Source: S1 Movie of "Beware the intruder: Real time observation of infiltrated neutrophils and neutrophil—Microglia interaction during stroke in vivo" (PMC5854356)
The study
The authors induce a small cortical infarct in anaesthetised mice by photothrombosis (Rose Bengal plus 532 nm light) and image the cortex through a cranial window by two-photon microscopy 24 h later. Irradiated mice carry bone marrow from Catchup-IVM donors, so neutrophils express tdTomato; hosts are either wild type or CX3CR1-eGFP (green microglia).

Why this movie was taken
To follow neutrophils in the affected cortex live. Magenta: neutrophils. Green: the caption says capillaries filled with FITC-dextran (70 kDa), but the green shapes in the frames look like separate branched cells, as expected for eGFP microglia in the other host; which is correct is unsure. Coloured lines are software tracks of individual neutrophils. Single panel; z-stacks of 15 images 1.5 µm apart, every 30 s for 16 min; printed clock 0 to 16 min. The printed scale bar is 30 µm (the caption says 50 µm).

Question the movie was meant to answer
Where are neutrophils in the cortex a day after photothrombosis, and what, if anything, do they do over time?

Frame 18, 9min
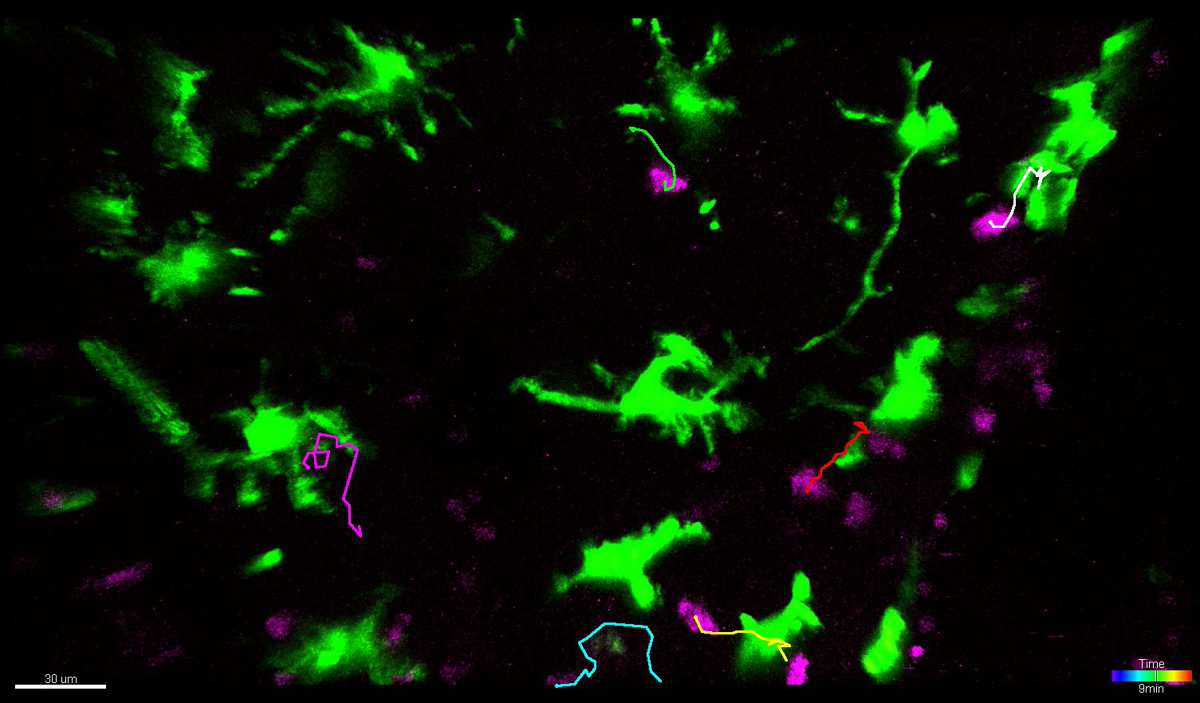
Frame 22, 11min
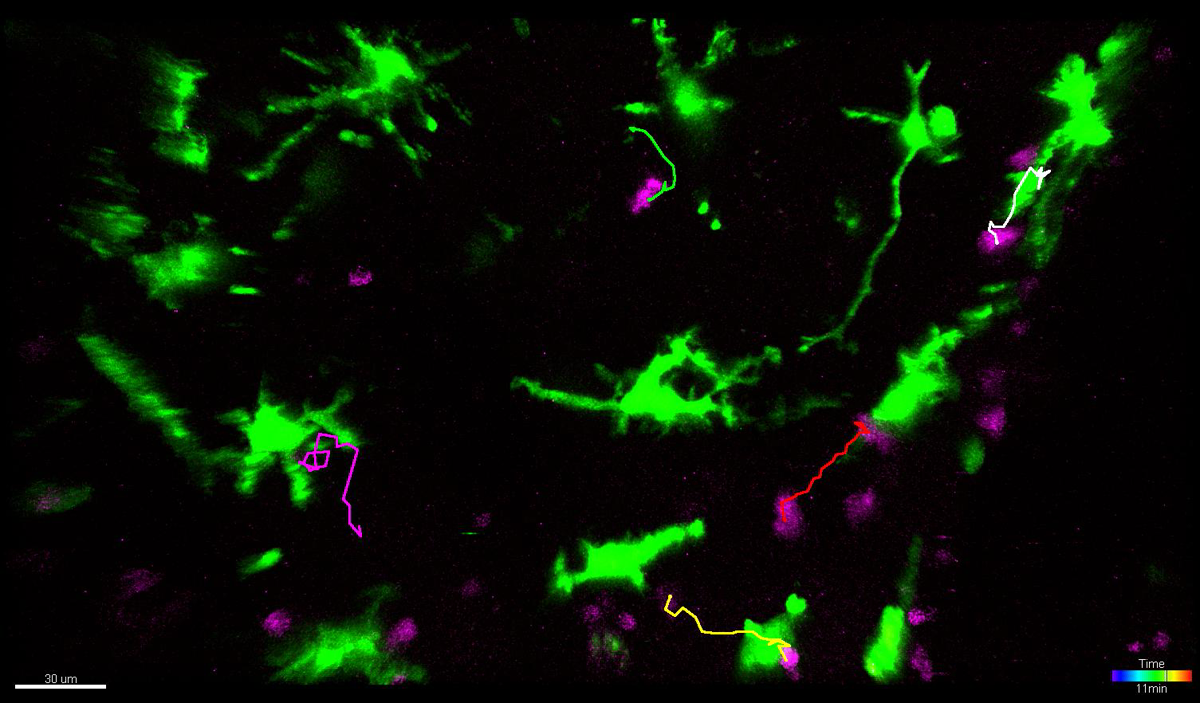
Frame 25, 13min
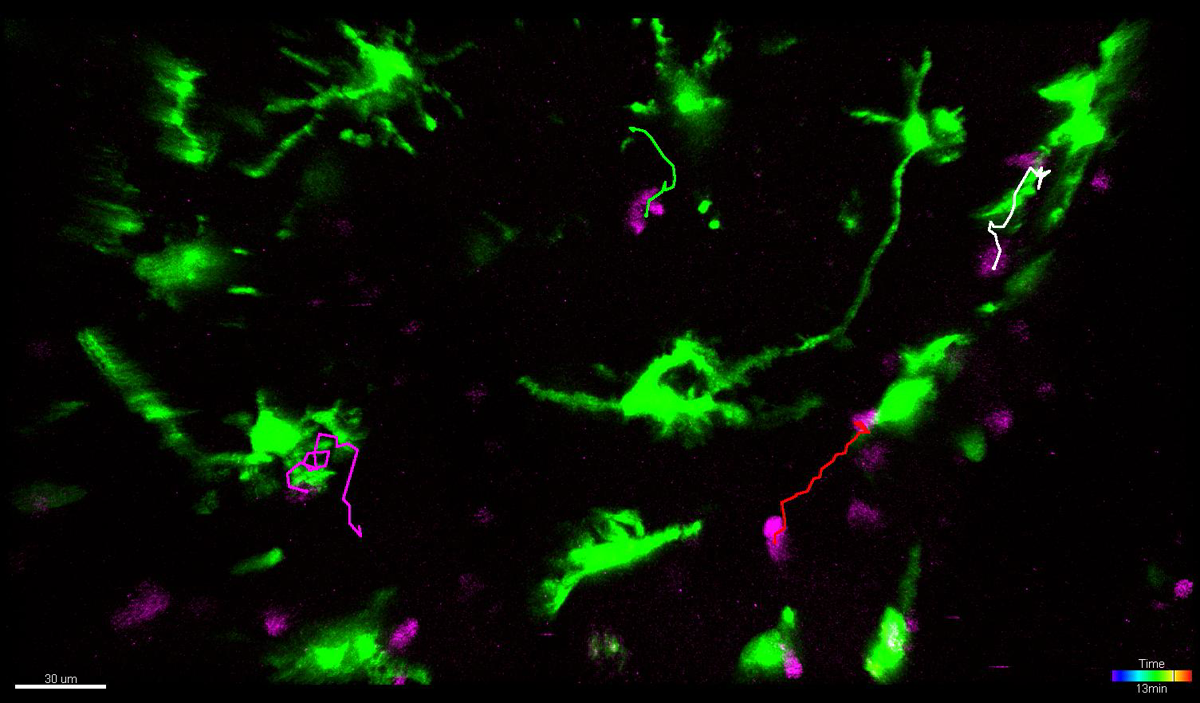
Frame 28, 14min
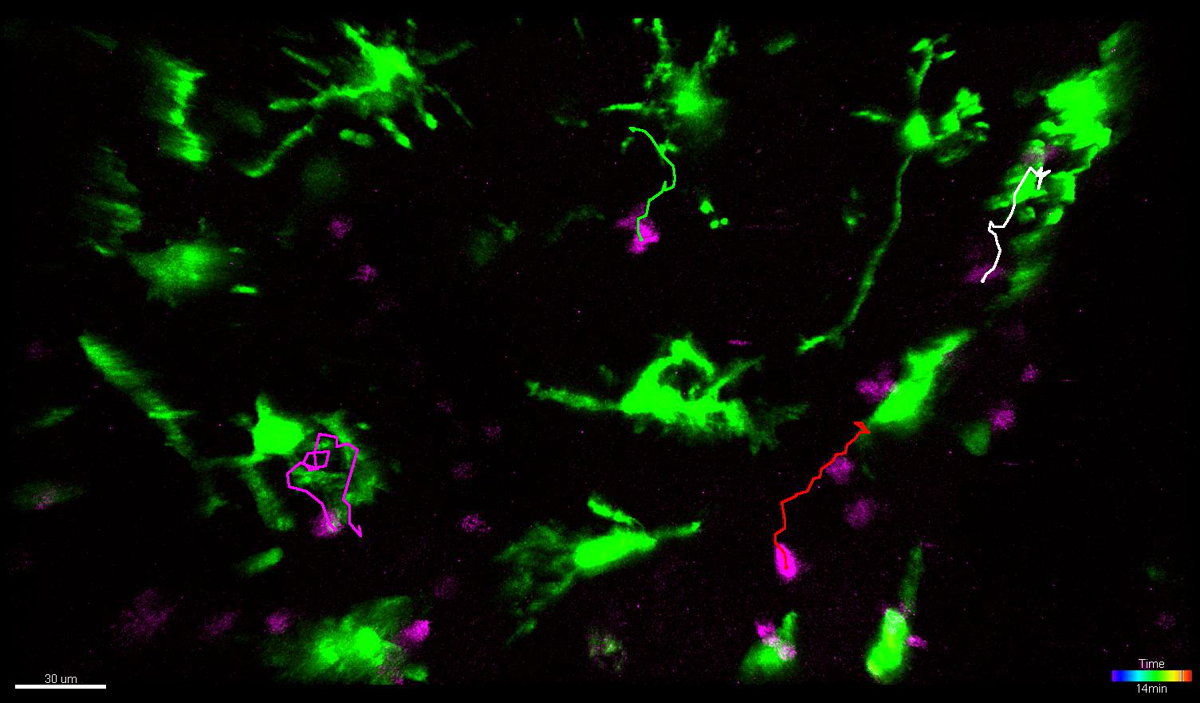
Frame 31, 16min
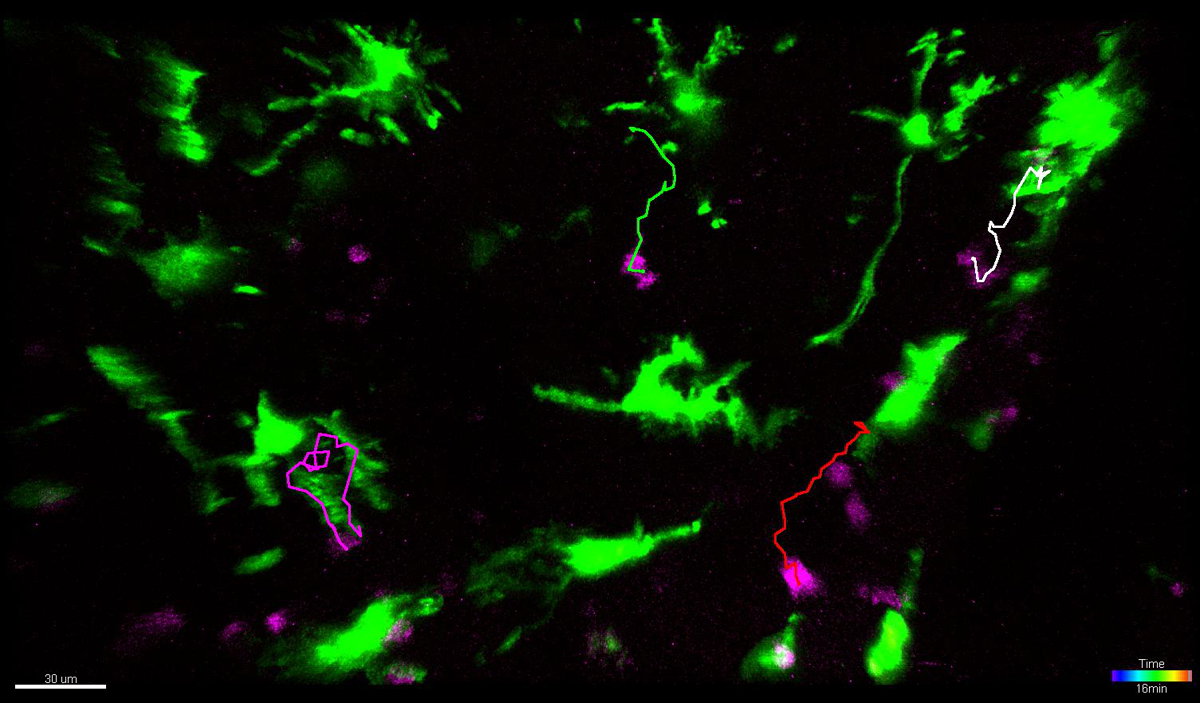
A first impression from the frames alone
Two neutrophils at one departure site leave in roughly opposite directions. Seen: by frame 24 two tdTomato bodies sit at or just below the base of the stout cell. Over frames 25-31 one slides up the microglial flank, overlapping it most in frame 27, and ends off its upper-left margin about 14 µm away. The other moves about 15 µm down onto the first neutrophil's old path. The notes describe only the second. Inference: near-simultaneous opposite movement from one site fits poorly with carriage by flow or one shared directional cue. It suggests a branching or two-way adhesive surface, such as a vessel wall, perivascular space or the microglia itself. The upward body also passed a close overlap without being retained. Caveat: a faint body already lay near the upper position, so identity could have been exchanged.

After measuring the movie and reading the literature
Two adjacent brain neutrophils part in opposite directions
A day after a small stroke, one pair of neighbouring neutrophils beside a microglia-like cell is seen moving apart in nearly opposite directions, but the other moving neutrophils in the same recording point in mixed directions too, so this single event gives no evidence of a special two-way surface.

Not testable here: depth, true contact and any hidden vessel, since there are no z-stacks and no plasma dye. The cause of the separation is therefore inferred, from one pair in one recording.

What is seen. At the lower end of a stout microglia-like cell, two neutrophils lie one above the other by frame 24 and then part. In the blue channel the upper climbs the left flank by 16.3 µm net and the lower moves 15.4 µm left and slightly down, in 3.5 minutes, on headings 149° apart. A neighbour moves 2.8 µm and drift is about a pixel, so the separation is real in projection.

Corrections. The lower cell ends 3-5 µm beside the earlier neutrophil's path, not on it. The climb is continuous only to frames 27-28, where a faint third body merges; the signal then falls by more than half, so the body seen at the end may be another cell. The upper body's edge overlaps or abuts green in 8 of 8 frames and it is slowing when the movie stops, so "not retained" is unsupported. Yet at 4.7 µm/min it is faster than all six microglia-contacting cells in Fig 3B, so it may be passing at another depth.

What it means. Slow, stop-and-go motion like the paper's tissue cells argues against fast flow; that part of the first reading holds. The step to a branching or two-way surface is not supported. Leaving this pair out, 20 of 66 or 29 of 78 pairs of moving tracks differ by more than 120°, against a third by chance, and no common direction was detected. Limits: few tracks, some tracking errors, overlapping-window values up to 52%, and only two pairs within 20 µm, one being this pair. A local rule thus remains untested. Two independently crawling cells is the simplest account (about 65%); guidance along a structure about 20%; an identity error or a splitting mass remains possible.

Other movies. None of the three repeats it, and none is a fair test: S3 is a crop of this recording, S2 and S4 have no comparable site. S3 does show that green here is microglial eGFP and that the printed bar is right.

Print. The paper, all figures and supplements opened, gives no directions or pairs. The nearest work opened, on LPS-inflamed brain (PMC7753044), shows neutrophil tracks near microglia; random-walk models (PMC5010290) make mixed headings expected; alternate branching is known in capillaries (PMC7220926). What is left is one ordinary example.

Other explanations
1. Guidance along a structure (microglial flank, vessel wall, perivascular space) used in both directions: about 20%. For: U's edge touches green in 8 of 8 frames in projection; D runs 3-5 µm beside an earlier cell's path; several bodies lie along one oblique strip. Against: no vessel label, one event, chance-level divergence. Also U's 4.7 µm/min is faster than all 6 microglia-contacting neutrophils plotted in Fig 3B (up to about 4), so U may be passing at another depth rather than in contact. This counts against my own wording of touch as well.

2. Identity error: about 10% for the climb to frames 27-28; about 40% for which body is seen in frames 29-31.

3. One mass splitting in two: about 5%. Signal in the base box rises from 27 (frame 19) to 79 (frame 24), suggesting a second cell coming into focus. But frame 19 is a dip, and the single body of frames 13-17 gave 39-61, so splitting is less firmly excluded than I first stated.

4. Passive drift or projection jitter: under 2%. Carriage by flow: unlikely given minute-long pauses and slow speed, though S4 shows cells plugging or slowly squeezing through capillaries, so slow intravascular movement is not excluded.

5. One shared attractant gradient: not needed, not excluded; cells following a weak cue also turn.

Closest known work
PMC7753044 (passages opened), the nearest: LPS-inflamed mouse brain, overlaid parenchymal neutrophil tracks, microglial contacts, perivascular crawling. Same: tissue neutrophils moving within about 20 µm near microglia. Differs: LPS not stroke; the passages read do not describe paired departures from one site.

PMC7220926 (passages opened): consecutive neutrophils took alternate branches in 23 of 32 pairs. Same: neighbours diverge. Differs: inside liver and lymph-node capillaries toward a target; no bifurcation is shown here.

PMC5010290 (passages opened): neutrophils after sterile ear injury fit heterogeneous correlated random walks. Same: divergent headings are expected. Differs: skin, population-level.

PMC9672103 (search abstract only): neutrophils move along pericyte processes toward mast cells; a guidance precedent elsewhere.

PMC5854356 is the source. What is left as new: only a description of one pair at one microglia in stroke.

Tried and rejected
Drift, repeated frames and bleed-through: rejected. "Upper body always present": rejected for frames 20-28, open for 29-31. Excess of opposed headings over chance: not found in the field; the script does recover this pair (11.4 µm apart, 145°). Field-wide shared direction: not detected, low power. "Passed without being retained": not supported, as U is slowing beside the cell at the end; true contact is untested. S3 as an independent repeat: rejected, same recording.

